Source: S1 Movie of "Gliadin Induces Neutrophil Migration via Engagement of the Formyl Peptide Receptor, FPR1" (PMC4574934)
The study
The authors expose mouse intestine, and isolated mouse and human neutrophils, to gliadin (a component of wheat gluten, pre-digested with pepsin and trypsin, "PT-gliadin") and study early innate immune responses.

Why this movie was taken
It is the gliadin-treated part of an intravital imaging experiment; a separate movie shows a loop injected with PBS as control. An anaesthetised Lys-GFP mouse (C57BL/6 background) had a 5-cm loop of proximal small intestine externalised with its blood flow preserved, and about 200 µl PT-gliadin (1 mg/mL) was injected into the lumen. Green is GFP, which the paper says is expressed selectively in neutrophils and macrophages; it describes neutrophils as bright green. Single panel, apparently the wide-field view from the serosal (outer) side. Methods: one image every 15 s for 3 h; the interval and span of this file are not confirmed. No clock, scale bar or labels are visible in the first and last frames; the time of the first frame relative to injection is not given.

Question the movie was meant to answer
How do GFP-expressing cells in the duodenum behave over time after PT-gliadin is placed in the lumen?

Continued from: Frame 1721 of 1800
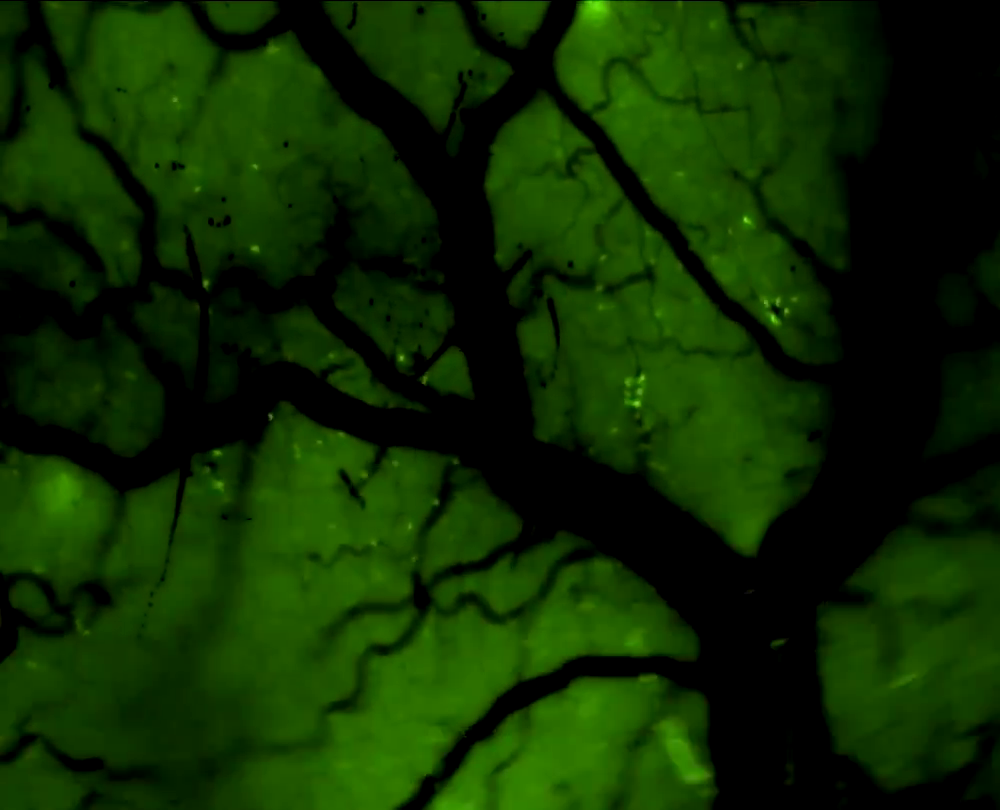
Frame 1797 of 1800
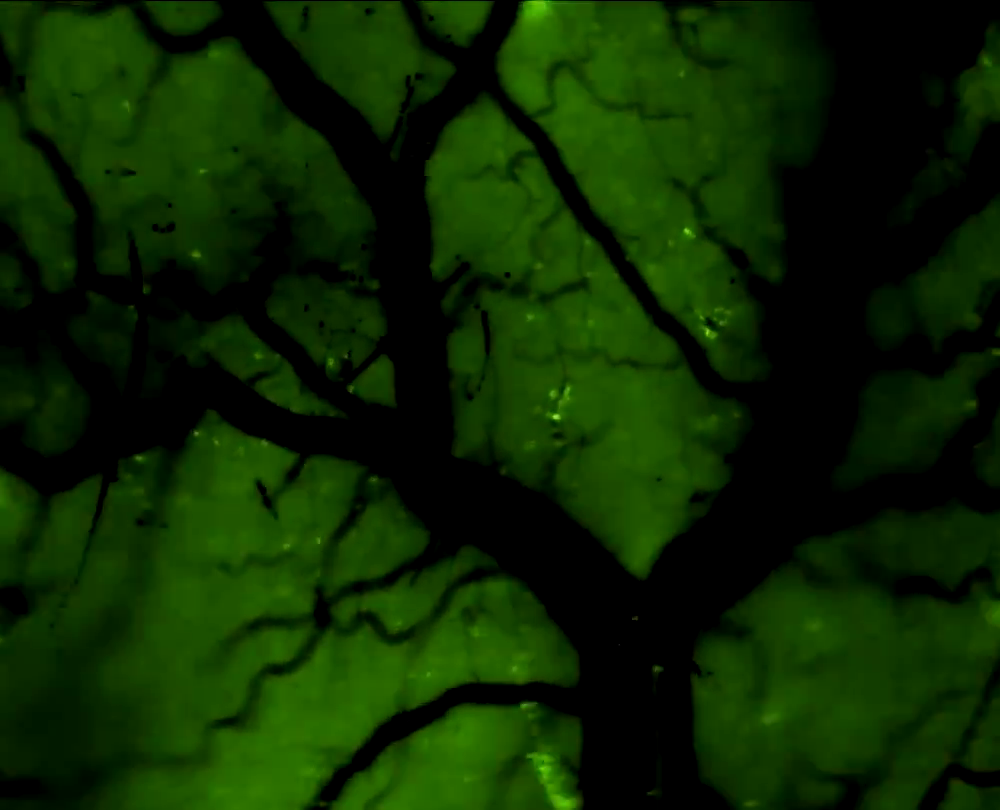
Neutrophils remain held at the same few venules as the movie closes, with only small shifts within each site. On the fine vessel beside the main trunk, the Lys-GFP string returns with its crowded lower end as soon as the wall steadies, which confirms that its earlier loss was motion. It smears again near the end, so that fading is not detachment either.

Above the fork of the Y-shaped vessel, the two rows tilt slightly and blur together in single frames, but they return in nearly the same places each time the wall steadies. They are a stable arrangement, as expected of cells firmly held along a vessel's two sides or parked just outside it; free exchange on the endothelium fits less well. The ring of cells beside the diagonal vessel also persists, near its steady single neighbour.

Overall, recruitment is patchy and lasting, probably driven by local tissue signals, with early movement along the vessel giving way to firm retention. The tissue newly exposed at the wall's edge shows displacement, not spread. Emigration remains unproven without deeper imaging, and dependence on gliadin cannot be judged from this loop alone.

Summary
Neutrophils accumulate in gut when tissue signals make venular endothelium adhesive; elsewhere, selectins slow them and integrins hold them (PMC6699825). Lys-GFP also marks macrophages, so neutrophil identity here rests on brightness, vessel association and movement. I give times as frame numbers because the interval is unconfirmed.

At frame 1 the wall is mostly quiet, with scattered cells and no strings along small venules. From about 110 a few cells gather above the fork of the Y-shaped vessel. Signal there grows through a long blurred stretch, and by 641 cells bead along much of the vessel. They redistribute until about 1000; then the stem empties and a group above the fork becomes fixed until the end. A cluster by the diagonal vessel grows mainly between 1080 and 1220, then opens into a ring without losing much signal. The string beside the main trunk roughly doubles its signal from 1129 to 1650, then levels off. Meanwhile the wall moves, shortens and drifts in focus, so I trust local changes more than field-wide ones.

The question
After PT-gliadin, bright GFP-positive cells gather at a few small vessels and stay there, first changing place, later mostly fixed. Frames 1 and 641 show the contrast best at the Y-shaped vessel, and 1265, 1493 and 1797 show growth and persistence elsewhere. In the paper's PBS loop I see scattered cells and a small group present from the start, but no comparable dense strings along venules, so handling alone is a less likely cause. That is one loop each, with differing focus, and simple field-wide spot counts did not separate them. In the paper's chamber assay, isolated mouse neutrophils advance farther toward PT-gliadin, so direct attraction is possible. The movie does not resolve rolling speeds, individual tracks or exit from vessels, nor distinguish neutrophils from macrophages.

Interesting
1. Recruitment is focal: the Y-shaped vessel carries a dense string at 641 and 993 while nearby in-focus vessels stay almost bare. Local chemokine, adhesion-molecule or flow differences could explain this. I am fairly sure of the pattern, not its cause. Test by labelling ICAM-1 and P-selectin, measuring flow and mapping luminal gliadin.

2. Cells switch from moving to staying. Above the Y's fork, two bright positions established by about 1012 persist for nearly 800 frames, later joined by two short rows. This could be firm arrest inside the vessel or retention just outside it. I am fairly sure of the fixed positions, not of single-cell identity. Test by two-photon tracking with a plasma dye, with and without blockade of Mac-1 or the leukotriene B4 receptor.

3. The wall shortens: the distance from the upper vessel fork to the main trunk junction falls by about 35%, mostly between 343 and 1255, while a span across it widens by roughly 15%. Distances I checked in the PBS loop fall by only 2–6%. Muscle contraction, settling or tilt could do this, and compaction would inflate cell density. The main trunk also broadens, but so does a large PBS vessel, so that is not specific. I am confident of the apparent shortening, not its cause. Test with three-dimensional imaging, a muscle relaxant and more PBS loops.

